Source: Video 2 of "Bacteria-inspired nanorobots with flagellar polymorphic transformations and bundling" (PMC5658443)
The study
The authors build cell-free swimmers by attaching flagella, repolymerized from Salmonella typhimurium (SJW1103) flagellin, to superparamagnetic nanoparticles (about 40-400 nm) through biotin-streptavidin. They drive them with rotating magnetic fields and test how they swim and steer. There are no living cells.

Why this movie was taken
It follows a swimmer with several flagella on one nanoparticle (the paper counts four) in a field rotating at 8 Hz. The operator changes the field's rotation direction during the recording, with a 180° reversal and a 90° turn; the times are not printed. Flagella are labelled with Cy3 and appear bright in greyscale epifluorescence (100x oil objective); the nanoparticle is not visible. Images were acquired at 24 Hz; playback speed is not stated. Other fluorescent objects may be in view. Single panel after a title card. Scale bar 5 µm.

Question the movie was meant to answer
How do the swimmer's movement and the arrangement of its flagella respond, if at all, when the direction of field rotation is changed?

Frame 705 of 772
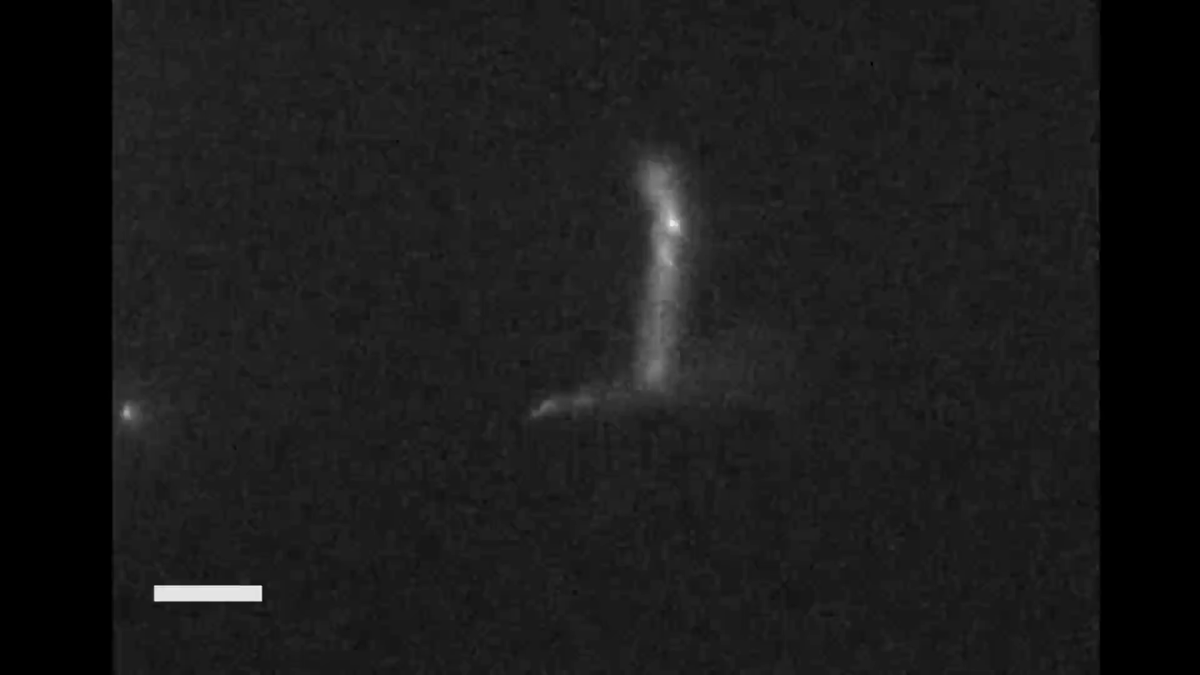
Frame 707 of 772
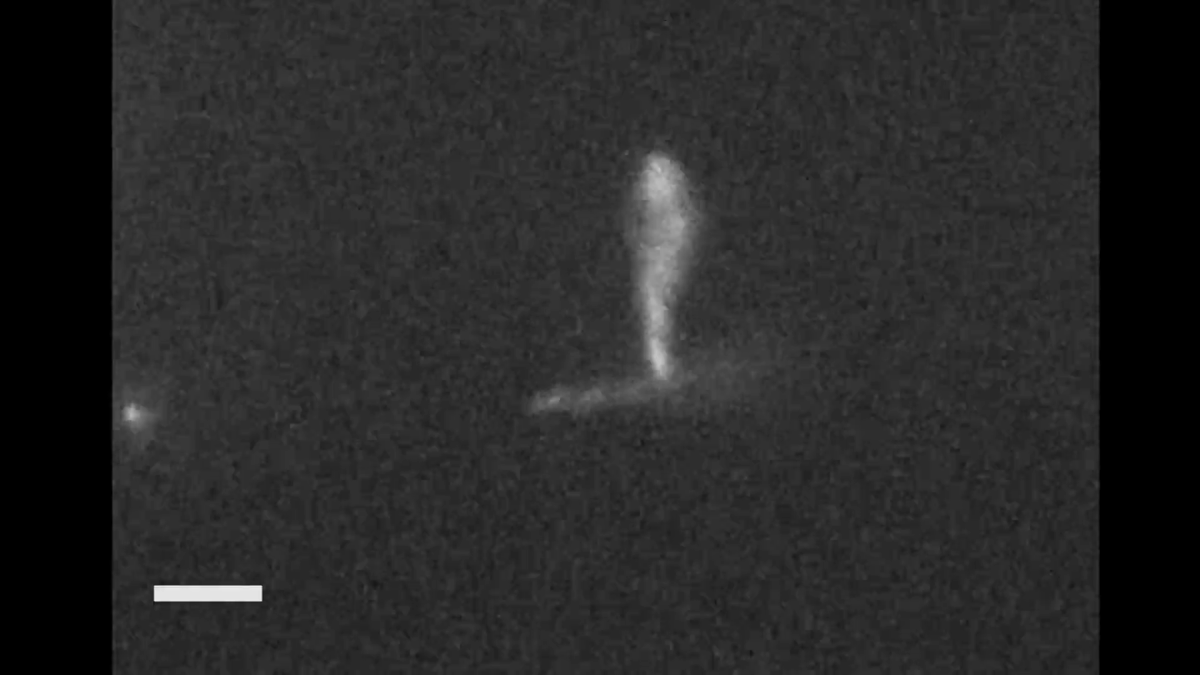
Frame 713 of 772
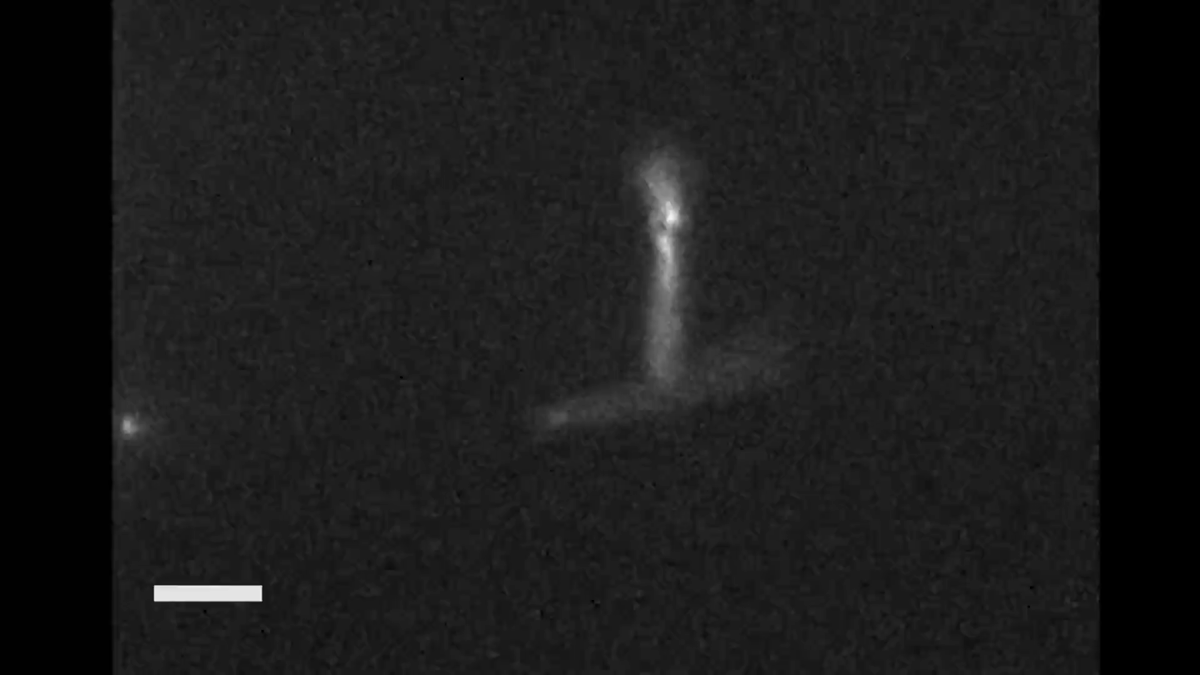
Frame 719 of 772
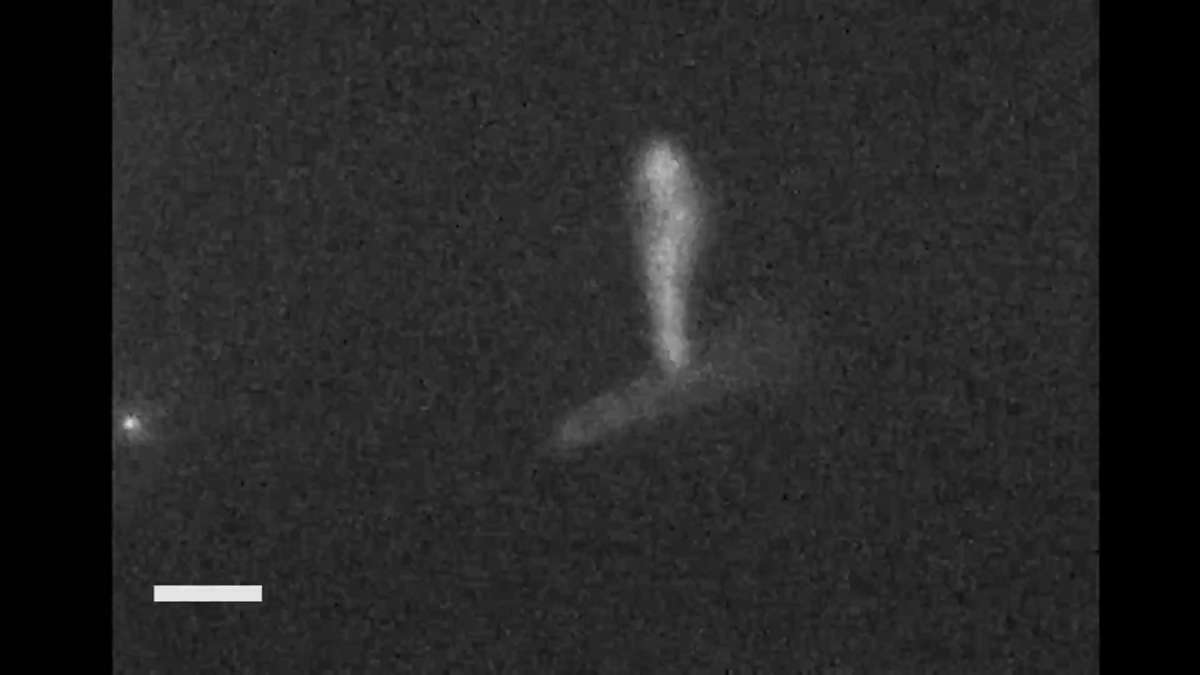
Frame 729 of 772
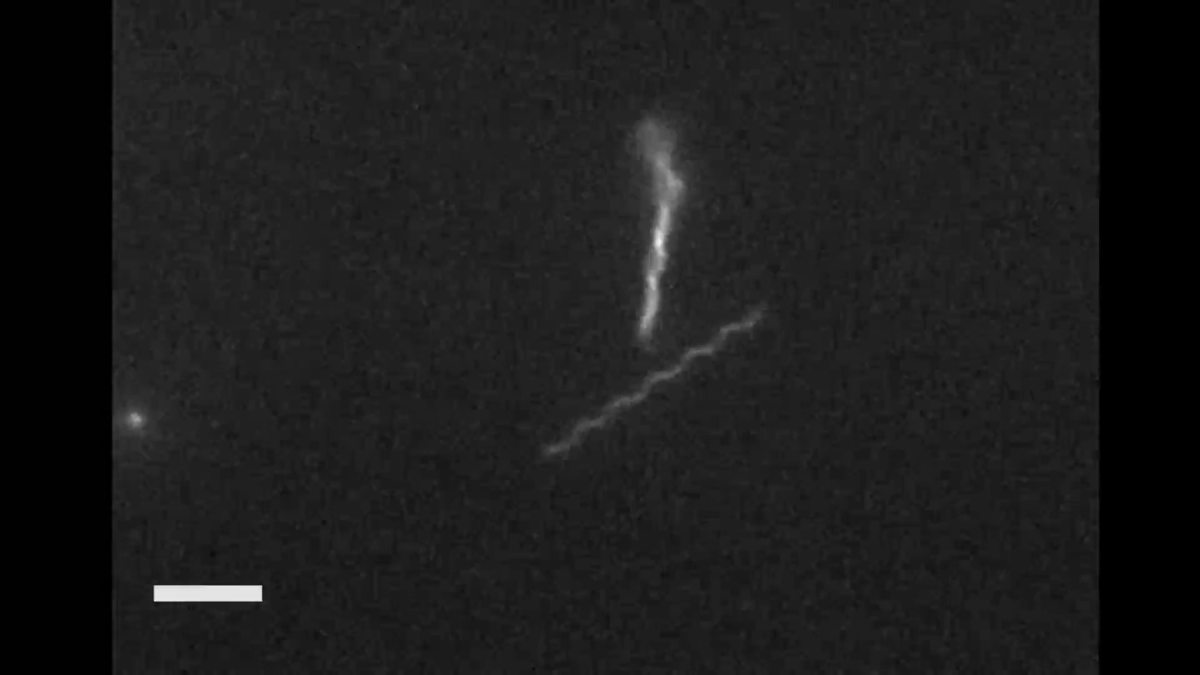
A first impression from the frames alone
An undriven filament shows the same sharp-end, fanned-end shape, so much of the apparent loosening may be tilt. Frames: the free filament is a broad, hazy band at 707-719, a crisp helix along its whole length at 727-729, then sharp in one part and fanned in another at 749-771. The swimmer shows the same pattern: thin front and wide rear at 221-265, the inverse at 397-419, with sharpening that progresses along the body by 441-463. The free filament has no neighbours to splay from and appears undriven, so tilt through the focal plane can produce the pattern by itself. This is a defocus control inside the movie. It weakens the idea that the fans of 4-5 µm are unbundled filaments, although they are wider than the free filament's haze and some real sweeping may remain.

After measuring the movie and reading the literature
Some flagellar fanning is focus blur, not loosening
A loose single flagellum shows the same sharp-then-fuzzy look as the magnetic swimmer, so that look alone does not prove the swimmer's flagella are coming apart; focus blur fits the narrower fans well, but a simple focus-blur test does not settle the widest ones.

No depth was measured in this movie, and the best in-plane test goes against simple defocus for the swimmer's widest fans. The first reader's idea is therefore kept only in part.

The observation holds. The one free filament is crisp along its length at 727-729, sharp at one end and 1.6-1.9 µm wide at the other by 745, and by 757-771 has a short crisp piece with haze on both sides. Intensity across it stays roughly constant while its peak falls. One filament cannot splay from itself, so this is best read as a line crossing the focal plane. It lay beside the swimmer, and 'undriven' was not tested. Two of two free flagella in Movie 1, where no swimmer actuation is described, show the pattern too, one reaching 4-4.7 µm. So neither the shape nor a 4-5 µm width alone shows loosening.

To ask what the swimmer itself does, I compared blur along and across its tip. Defocus should soften both equally (simulated ratio 0.86-1.16); splay or sweep widens only across (0.26-0.60). Of seven right-end windows in this single swimmer, two are clearly defocus-like (145-200, 26 of 28 frames; 561-611, 23 of 26), two are near the range (203-237, 0.91; 347-375, 0.90), and three fall below it (239-271, 0.58; 273-300, 0.59; 301-345, 0.64), with 0 of 30 frames at 239-300 reaching it. The left-end fans at 311-439 gave no usable answer. A spot stayed sharp at 145-200, favouring body tilt over refocus there, but it blurred at 305-375.

At 239-300 the arm is widest mid-way and narrower at the tip, which straight splay does not give. A bow returning toward focus gives mostly 0.64-0.77 and the right outline, close to the data but a little high. Whirling of a bowed arm, or modest loosening, is open. Lateral jitter is small, no positive sign of sweeping, but a symmetric or averaged sweep would hide.

The paper notes focal excursions for its steering movie only, models the pairs as tightly bundled and reports no bundling change on 180° reversal. Fig. 4 was viewed; the image of Fig. S3 could not be opened. None of its claims is overturned. The searches found no paper making this check, but the optics are ordinary.

Verdict: observation confirmed; interpretation supported in some windows, unsettled for the widest fans. Seen: widths and ratios. Untested: depth, tilt angle, cause. A z-stack or biplane recording would decide.

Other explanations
1) Loosened/splayed flagella. For: low ratio and flat-topped lateral profile at 239-300. Against: simple straight splay is widest at the tip, but 239-300 is narrower there than mid-arm; 145-200 and 561-611 ratios exclude it as main cause there. About 20% as a major contributor at 239-345, under 10% at 145-200 and 561-611.
2) Whirling of a bowed arm at 8 Hz within the exposure. For: low ratio; spindle outline at 273-291; simulated sweep 0.56. Against: lateral jitter mostly 0.06-0.23 µm and no clear 8 Hz alias, though a symmetric or fully averaged sweep would hide. About 30% as a contributor at 239-345.
3) Whole-field focus change. For: spot dims and broadens at 305-375; swimmer and free filament sharpen together at about 723-727. Against: spot steady at 145-200; gradient lies along one object. A contributor at some times.
4) Polymorphic change. Against: helix looks the same when focus returns (by eye, pitch not measured). Under 5%.
5) The free filament is a detached swimmer flagellum or is turned by the swimmer's flow or the field. A dot at 617-639 becomes the crossbar at 651-697 (by eye), favouring a bystander first seen end-on. 'Undriven' was not tested; Movie 1 is the cleaner control.

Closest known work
Nearest opened: PMC5658443, the source paper. Same: swimmers leave the focal plane. Left as new: only the width, intensity and isotropy measurements on Movie S2 and the single-filament comparison; no new biology.
PMC6023239 (opened, passages): holography of sperm flagella with z excursions nearly as large as the in-plane envelope; same lesson about 2D views, different object and method. PMC11853445 (opened, passages): review of flagellar imaging; returned passages not relevant. PMC4686982 and PMC3747275 (title/abstract only): flagellar precession; simulated unbundling; they bear on the rivals. Defocus of tilted filaments is textbook optics (established knowledge).

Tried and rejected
First spot fit used the wrong box, redone in a check. Left-end fits in a check often hit the panel edge; redone for 311-439 in a check, inconclusive. Intensity budget for a lost flagellum gave 20 and 53 for the same swimmer before the turn, because of the box background; unused. First simulation clipped the lateral wings and gave 0.65-0.87 for pure defocus; repeated with wider strips. The real 203-237 ratio moved from 0.71 to 0.91 and 145-200 from 1.17 to 1.41 with the wider strip, so values depend on the window; 239-300 stayed low (0.56-0.65 then 0.58-0.59). Free-filament end fits in single frames scatter: lateral 1.1-2.1 and axial 1.2-6.6 µm apart from one failed lateral fit (13 µm, frame 755); the stack (1.80, 2.14) is weak support. Movie 1 tip ratios are about 1.6, 1.6-1.8 and 0.96, so even single filaments do not sit tightly at 1. Free-filament bins beside the swimmer in 737 and 743 are contaminated. Simulations use a geometric cone, not a measured PSF.

